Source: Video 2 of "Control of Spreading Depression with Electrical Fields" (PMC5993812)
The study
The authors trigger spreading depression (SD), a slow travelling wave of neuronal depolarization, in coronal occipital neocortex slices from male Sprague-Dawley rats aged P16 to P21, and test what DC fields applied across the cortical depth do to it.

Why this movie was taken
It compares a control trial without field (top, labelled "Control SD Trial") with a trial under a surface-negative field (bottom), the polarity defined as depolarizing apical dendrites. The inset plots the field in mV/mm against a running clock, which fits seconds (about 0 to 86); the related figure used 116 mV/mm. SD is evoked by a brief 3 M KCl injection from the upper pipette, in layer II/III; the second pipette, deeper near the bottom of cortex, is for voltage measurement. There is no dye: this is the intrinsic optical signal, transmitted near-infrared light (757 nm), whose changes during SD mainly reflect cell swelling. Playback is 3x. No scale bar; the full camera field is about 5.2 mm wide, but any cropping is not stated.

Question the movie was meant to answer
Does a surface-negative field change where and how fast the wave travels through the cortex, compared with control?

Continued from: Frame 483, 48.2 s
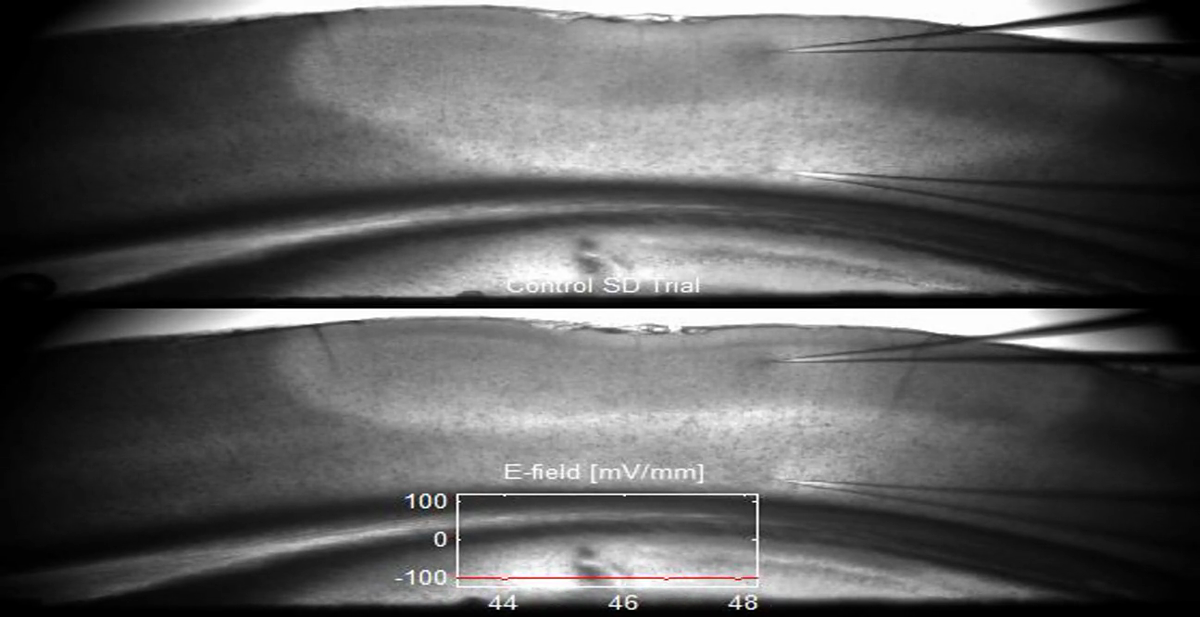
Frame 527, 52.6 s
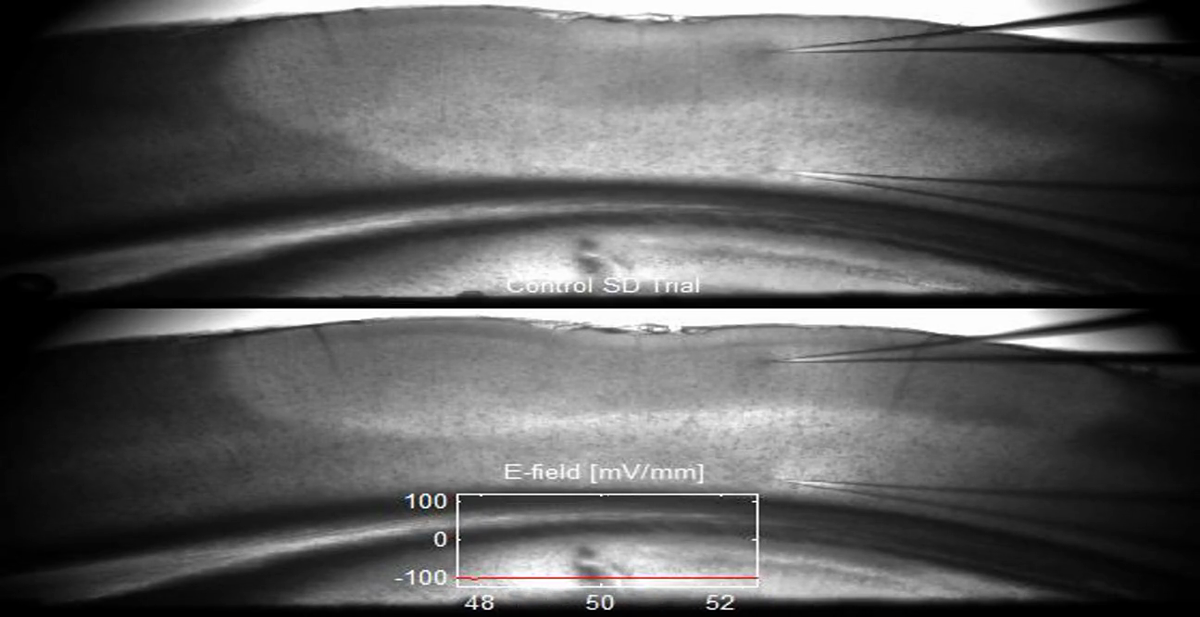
Both SD waves are still regenerating by igniting fresh cortex, and the field wave's head start is fading rather than growing. Away from the pipettes, control recruits about 0.3 mm in 4.4 s and the field wave about 0.27 mm (assuming the full camera field), roughly 3.7 to 4 mm/min. The field lead has shrunk from about 1 s to about 0.5 s, so depolarized apical dendrites probably aided ignition without sustaining faster spread, although the difference is close to edge blur. On the dim pipette side both creep on more slowly, with control still ahead.

In control, cells next to the white matter keep joining, about 10 s after the upper layers, much the same delay as before. The deep layers are probably recruited from above and then keep pace.

With the field still near -100 mV/mm, the wave's pale lower rim lengthens, lying a little past half depth near the pipettes and at about 70% of depth farther away. The field thus limits depth less there, perhaps because its strength or the cells' orientation differs. Tissue around the deep pipette shows no new swelling.

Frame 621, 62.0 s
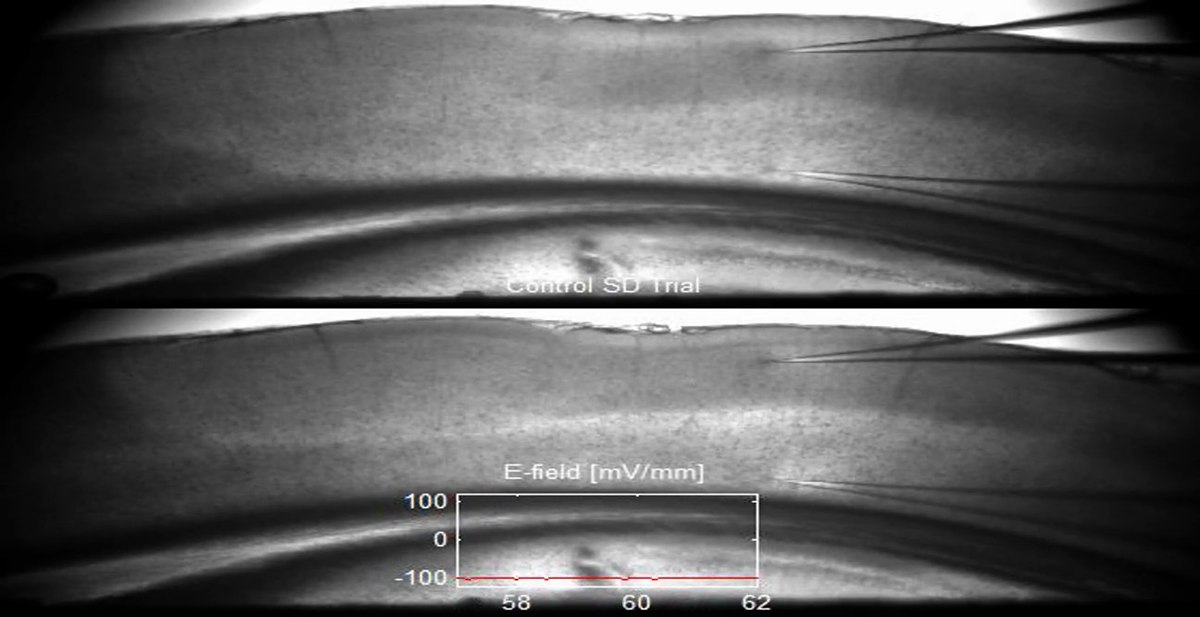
Both SD waves are still self-sustaining, igniting resting cortex at matched speed. Away from the pipettes, each upper-layer front recruits about 0.5 mm in 9.4 s (assuming the full camera field), roughly 3.3 mm/min. The edges are level within their blur, so little of the field wave's head start remains. Apical depolarization therefore favours where SD spreads more than how fast. Both fronts now fade into dim tissue, making further tracking less certain, and on the pipette side they can no longer be followed reliably.

In control, cells along the white matter join the wave and the deep end of the front advances as far as the upper part, still about 10 s behind. The deep band behind it dulls, except for a thin strip against the white matter that stays swollen.

Under the sustained field, the swollen rim lengthens and deeper cells still appear unrecruited. Near the pipettes, tissue just below the stalled boundary holds about 5 to 10% above its pre-wave transmission, fading to no change toward the bottom of cortex. The pale rim is thus partly real swelling, perhaps from K+ spreading down, and not only contrast with the darkened layers above.

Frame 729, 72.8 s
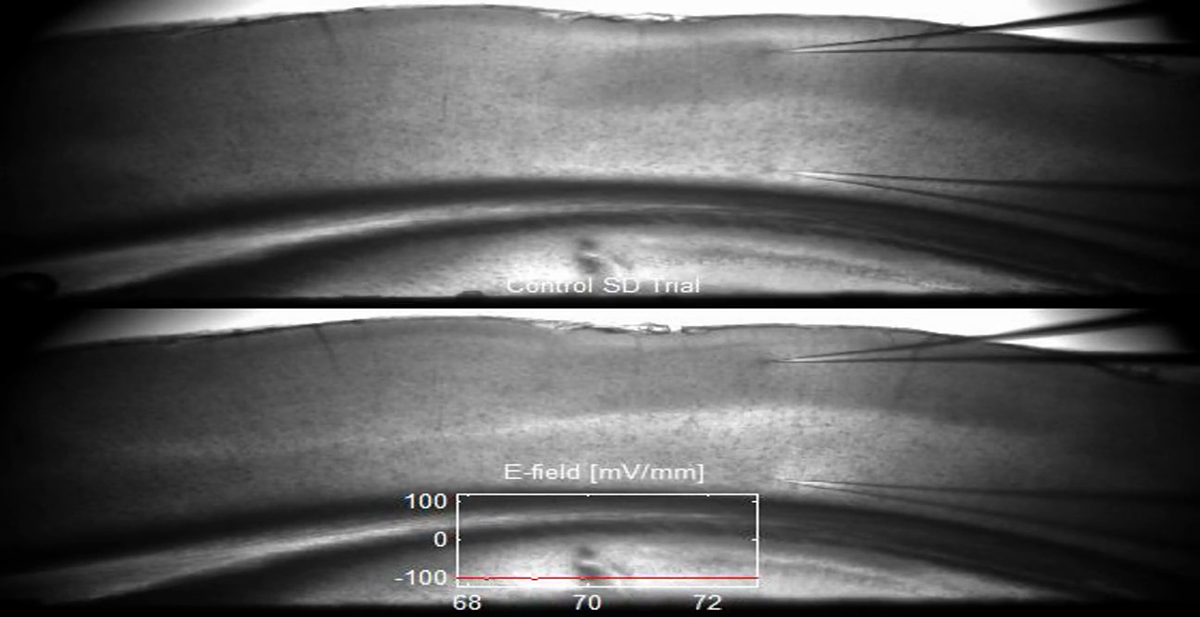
Both SD waves have now run into the dim edge of the illuminated slice. Away from the pipettes, the leading swelling in the upper layers can be followed only for the first several seconds, at similar positions in both trials, so these frames add little about speed.

In control, the last dark wedge of unrecruited deep cortex beside the white matter pales and shrinks until about 69 to 73 s. Deep cells there are still swelling about 10 s after those above, completing nearly full-depth SD. With the field held near -100 mV/mm, the pale rim persists a little past half depth near the pipettes and deeper away from them, and the deepest cells show no comparable swelling, consistent with hyperpolarized deep somata resisting recruitment even after the front has passed.

Behind the fronts the upper layers now follow two courses. Around the injection site they sit about a quarter below their pre-wave transmission in both trials and are still darkening, which subsiding swelling cannot explain alone; dendritic beading could. Farther away, upper cortex that dimmed after the front begins to brighten again, more in control than under the field, perhaps a second, slower swelling. Membrane voltage cannot be inferred.

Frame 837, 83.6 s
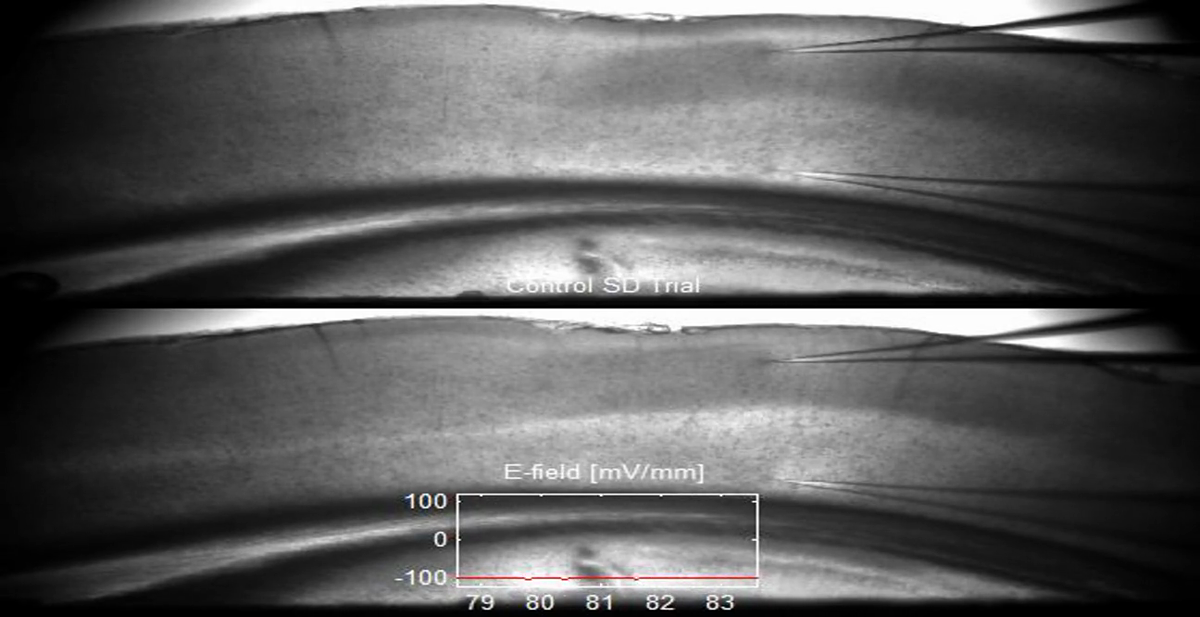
Both cortices are in the slow aftermath of SD, with no second wave in the visible tissue, but they are not simply recovering. Away from the pipettes, upper layers invaded earlier brighten again, by about 10 to 15% of their resting level in control and about half that under the field; in control some deep cortex does so too. Each site had first peaked with the wave and dimmed for about 20 s, so this looks like a slow second phase of the same SD, perhaps delayed swelling of astrocytes or reversal of the scattering change. Only the most recently invaded, farthest cortex dims, as its first swelling eases or dendrites bead. The zone around the injection site keeps darkening slightly below its pre-wave level.

Under the field, still near -100 mV/mm, the boundary near the pipettes does not move and its rim stays slightly brighter than at rest. Far from the pipettes, the boundary creeps deeper, to about three-quarters of cortex, far slower than the wave. K+ seeping down could swell those cells or recruit them late.

In this pair of trials, then, the field confined SD to superficial cortex, more tightly near the pipettes, without clearly changing its lateral speed. Whether deep cells would ignite once the field ends is not shown.

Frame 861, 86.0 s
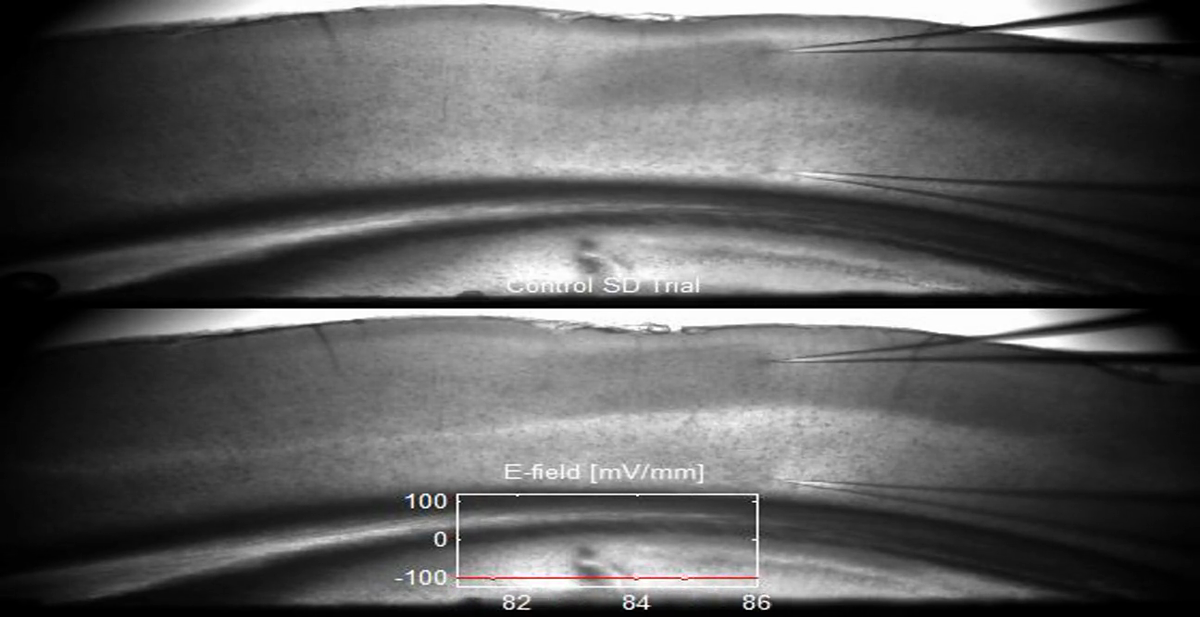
Neither cortex changes obviously over these last 2.4 s, so the aftermath of SD is slower than this interval can resolve well. The trends of the previous seconds barely progress: upper layers away from the pipettes brighten by perhaps another 1 to 2%, clearest under the field, while the zone around the injection site stays about a quarter below its pre-wave transmission in both trials. Pumps and astrocytes are probably still restoring ion gradients, but the optical signal cannot say whether the neurons have repolarized.

With the field still near -100 mV/mm, the boundary near the pipettes, a little past half depth, holds still. K+ leaking down from the recruited layers has therefore not set off a visible delayed wave in the cells below, which fits hyperpolarized deep somata staying under threshold. By now K+ above may also have fallen too far to ignite them, so this late stability alone does not prove the field is still holding them back. Far from the pipettes the tissue just below the boundary still pales slightly. The recording ends with the field on, and one pair of trials cannot show how reproducible the confinement is.

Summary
Rat cortical cells normally hold extracellular K+ low. A KCl pulse into layer II/III (about 4 s) overwhelmed that clearance, and a swelling halo formed around the tip from about 7 s. By 21.6 s both trials had a self-sustaining wave, in which depolarizing cells probably released enough K+ and glutamate to ignite their neighbours. Away from the pipettes the fronts sped up from about 2.3 to nearly 4 mm/min by 48.2 s (if the panel spans the full 5.2 mm field), reaching dim tissue after about 62 s.

Control SD also descended, reaching nearly four-fifths of cortical depth at 30.4 s and nearly the white matter by 41.2 s, with deep cells igniting about 10 s after upper ones. Under the field, on from about 4.3 s, SD filled the upper layers but stalled a little past half depth near the pipettes and at about 70% farther away. Around the injection site, transmission fell about a quarter below its pre-wave level, so subsiding swelling is not enough; dendritic beading may contribute. Farther off, upper layers dimmed and then brightened again late. Neither trial had recovered optically by 86.0 s; membrane voltage is unknown.

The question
The movie answers partly. Where the wave travels clearly differs: at 41.2 s control SD spans nearly all of cortex at the deep pipette, while field SD ends near half depth and cells at that pipette never visibly swell. Depolarized apical dendrites with hyperpolarized deep somata would explain this, though polarization is not measured here. The companion Supplementary Video 1, with the opposite polarity, shows the opposite: the wave stops in upper cortex and continues deeper. One caution is that repeated KCl-evoked SDs can fail in deep layers without any field (PMC5742611), and the order of these trials is not shown.

Speed shows no clear gain. Away from the pipettes both fronts cross the same 1.7 mm in about 29 s, near 3.6 mm/min. The field wave's lead of about 1 s arises near ignition and shrinks after 48 s. On the pipette side the field wave falls slightly behind control. One pair of trials cannot show reproducibility.

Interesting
1. Control's front slants, cells a third of the way down leading deep ones by about 10 s; under the field the leading cells are shallower still (37.8 to 48.2 s). Superficial cortex may set the pace, which would explain why confinement barely alters speed. The slant is clear; pacing is moderately likely, and SD starts in upper layers in rat visual cortex in vivo (PMC5742611). Cutting the slice between upper and deep layers, then comparing speeds, would test it.

2. Under the field, tissue just below the boundary near the pipettes stays 5 to 10% brighter than at rest (62.0, 86.0 s), and far away the boundary creeps deeper after 62 s. The change is fairly sure; its cause is not. Cells there may swell from K+ leaking down without igniting. K+ electrodes and whole-cell recordings across the boundary would distinguish these; switching the field off early could show whether deep cells then ignite.

3. Both waves start symmetric, but the side away from the pipettes accelerates while the other stays near 2.3 mm/min, about half as fast by 48.2 s. Regional differences in K+ clearance or cell density, or slice damage, could explain it. The asymmetry is fairly sure, its cause unknown. Injecting KCl from the opposite side under even illumination would help.

